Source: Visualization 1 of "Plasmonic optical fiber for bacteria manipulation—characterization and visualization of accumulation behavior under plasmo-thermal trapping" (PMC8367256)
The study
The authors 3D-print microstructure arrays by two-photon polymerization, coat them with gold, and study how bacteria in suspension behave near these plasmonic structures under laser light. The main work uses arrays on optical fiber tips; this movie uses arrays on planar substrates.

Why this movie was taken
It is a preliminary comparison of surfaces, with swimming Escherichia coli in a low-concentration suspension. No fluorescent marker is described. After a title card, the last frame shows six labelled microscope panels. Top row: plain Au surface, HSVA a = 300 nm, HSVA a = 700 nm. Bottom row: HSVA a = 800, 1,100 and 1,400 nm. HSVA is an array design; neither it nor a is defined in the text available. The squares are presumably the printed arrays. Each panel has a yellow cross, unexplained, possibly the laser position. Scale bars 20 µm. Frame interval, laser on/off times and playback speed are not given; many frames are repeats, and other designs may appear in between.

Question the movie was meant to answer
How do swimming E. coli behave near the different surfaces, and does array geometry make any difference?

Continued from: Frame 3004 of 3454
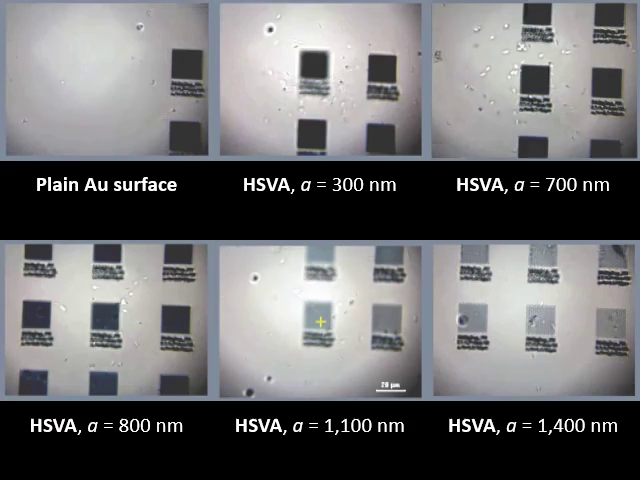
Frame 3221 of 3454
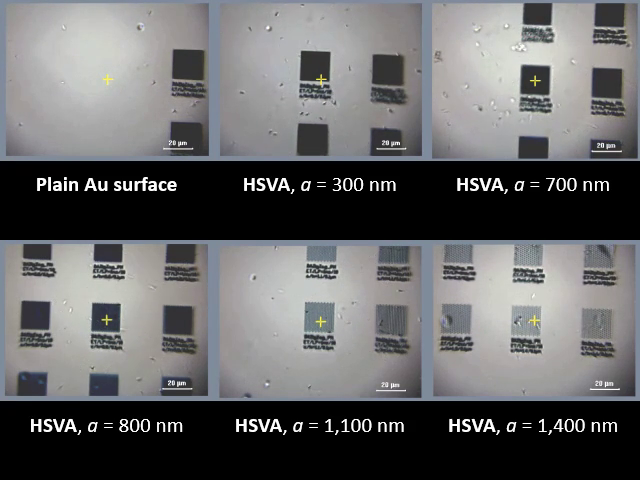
No new *E. coli* behaviour enters here: the six panels replay the post-exposure clips together, so they allow a direct comparison without adding independent evidence for an effect of geometry.

Seen together, the crowds differ in size and in how they thin. At 300 nm the dense early crowd gives way to scattered rods around and below the array. At 700 nm cells leave the array's margins and spread mainly to its left and below, and at 800 nm a smaller crowd spreads outward. At 1,100 nm a few cells by the marked array's upper edge are soon gone. Plain gold and 1,400 nm never show more than single visitors. Most cells keep changing place and angle, as swimmers released from an enriched region would, instead of being held on the relief. The rosette by the upper 700 nm label is the exception: its lobes stay together, consistent with adhesion.

Heat-driven convection remains a plausible cause of the enrichment, but unequal numbers of available swimmers could contribute.

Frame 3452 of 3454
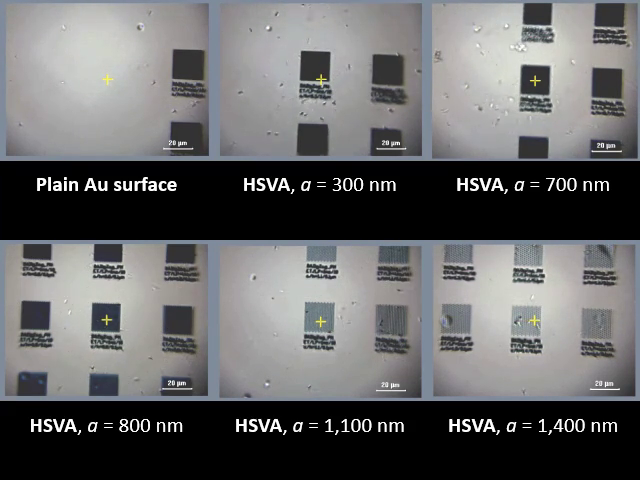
The *E. coli* again show nothing new: the post-exposure clips restart and run once more, so the renewed crowding at 700 nm is a replay, not fresh gathering. In it, cells first lie along the array's upper and left edges, then about a dozen or more spread mainly to its left and below, with places and angles still changing. The region thins without emptying.

The 300 and 800 nm crowds loosen in the same way, the small group at 1,100 nm breaks up early, and plain gold and 1,400 nm have only single visitors. The rosette darkens and brightens with focus but keeps its place and its lobes, consistent with adhesion.

Overall, the darker arrays probably heat water enough for convection to bring cells in, leaving most free to swim or diffuse away. That fits reversible gathering better than capture by the relief. Since arrival, temperature and laser timing are never shown, the mechanism and geometry trend remain tentative.

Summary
Free-swimming *E. coli* pass through the thin layer near the gold, while a minority of bodies stay attached. Before exposure, cells come and go singly on every surface (plain gold, frames 113-330; 300 nm, 596-820; 700 nm, 1086-1303; 800 nm, 1569-1793; 1,100 nm, 2059-2283; 1,400 nm, 2549-2766), and a few can be followed along curved or turning paths. After the captioned four minutes, plain gold gathers none (414). Loose crowds surround three arrays when their clips open: roughly 30 free cells at 300 and 700 nm and about 15 at 800 nm. A smaller group at 1,100 nm breaks up quickly, and 1,400 nm has only single visitors. The crowds thin and spread while cells change place and angle (1044, 1478, 1856), so most are probably swimming, not captured. The summary panels (3004-3452) replay these clips twice.

Dark arrays probably convert more light to heat, and warmed water would carry cells in by convection, as at other heated gold surfaces (PMC5386207). Thermotaxis may add to it, since buffer-adapted *E. coli* swim toward warmth (PMC5578741). Neither heating nor arrival is shown here, but the same study's fibre-tip movie shows dense *E. coli* gathering with the laser on and spreading after it goes off.

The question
The movie answers partly. Unheated *E. coli* swim past all the surfaces without gathering. After exposure, they gather loosely and reversibly near the 300, 700 and 800 nm arrays, weakly at 1,100 nm (start of the post-exposure clip, before 2507), and not visibly at 1,400 nm or on plain gold. Compare 820 with the clip ending at 1044, 1303 with the clip around 1478, and 1793 with 1856; 414 and the 1,400 nm clip before 3004 show the negative cases, and 3452 sets all six together.

Geometry therefore appears to matter, with closer spacing favouring gathering. The counts suggest 300 and 700 nm above 800 nm, and 1,100 nm below that, but they do not separate 300 from 700 nm. Each surface is shown once, focus varies, cells over dark arrays may be missed, and few swimmers were available at 1,400 nm even beforehand. The mechanism stays unproven.

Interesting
1. Cells kept exchanging after exposure (1044, 1569, 2059), and single rods near 700 and 1,100 nm kept turning on the spot like tethered cells. Many probably survived with working flagella, so gathering need not harm them. Moderately sure of continued swimming, since drift may contribute; survival of every cell is unknown. Test: fast tracking, viability stain and regrowth, with a paralysed *motA* mutant to separate swimming from flow.

2. A rosette of rod-like lobes by the upper 700 nm label is about 8 µm across after exposure against about 5.5 µm before at similar focus. It gains one more lasting lobe while other cells touch and leave (1303-1569). It may be cells sticking to an attached seed, an early step toward a microcolony. Sure of persistence, fairly sure of growth; how it grew during exposure is unseen. Test: fluorescent cells filmed through exposure, with fimbriae (*fimA*) mutants.

3. At 700 nm, the crowd spreads mainly left of and below the array, and at 300 nm it shifts from the right side to the left and below. Uneven residual flow could carry cells that way. Avoidance of heat is less likely, because *E. coli* without attractants do not actively avoid high temperature (PMC5578741). Low confidence, as cells over the array are hard to see. Test: tracer beads, temperature mapping and chemoreceptor mutants.

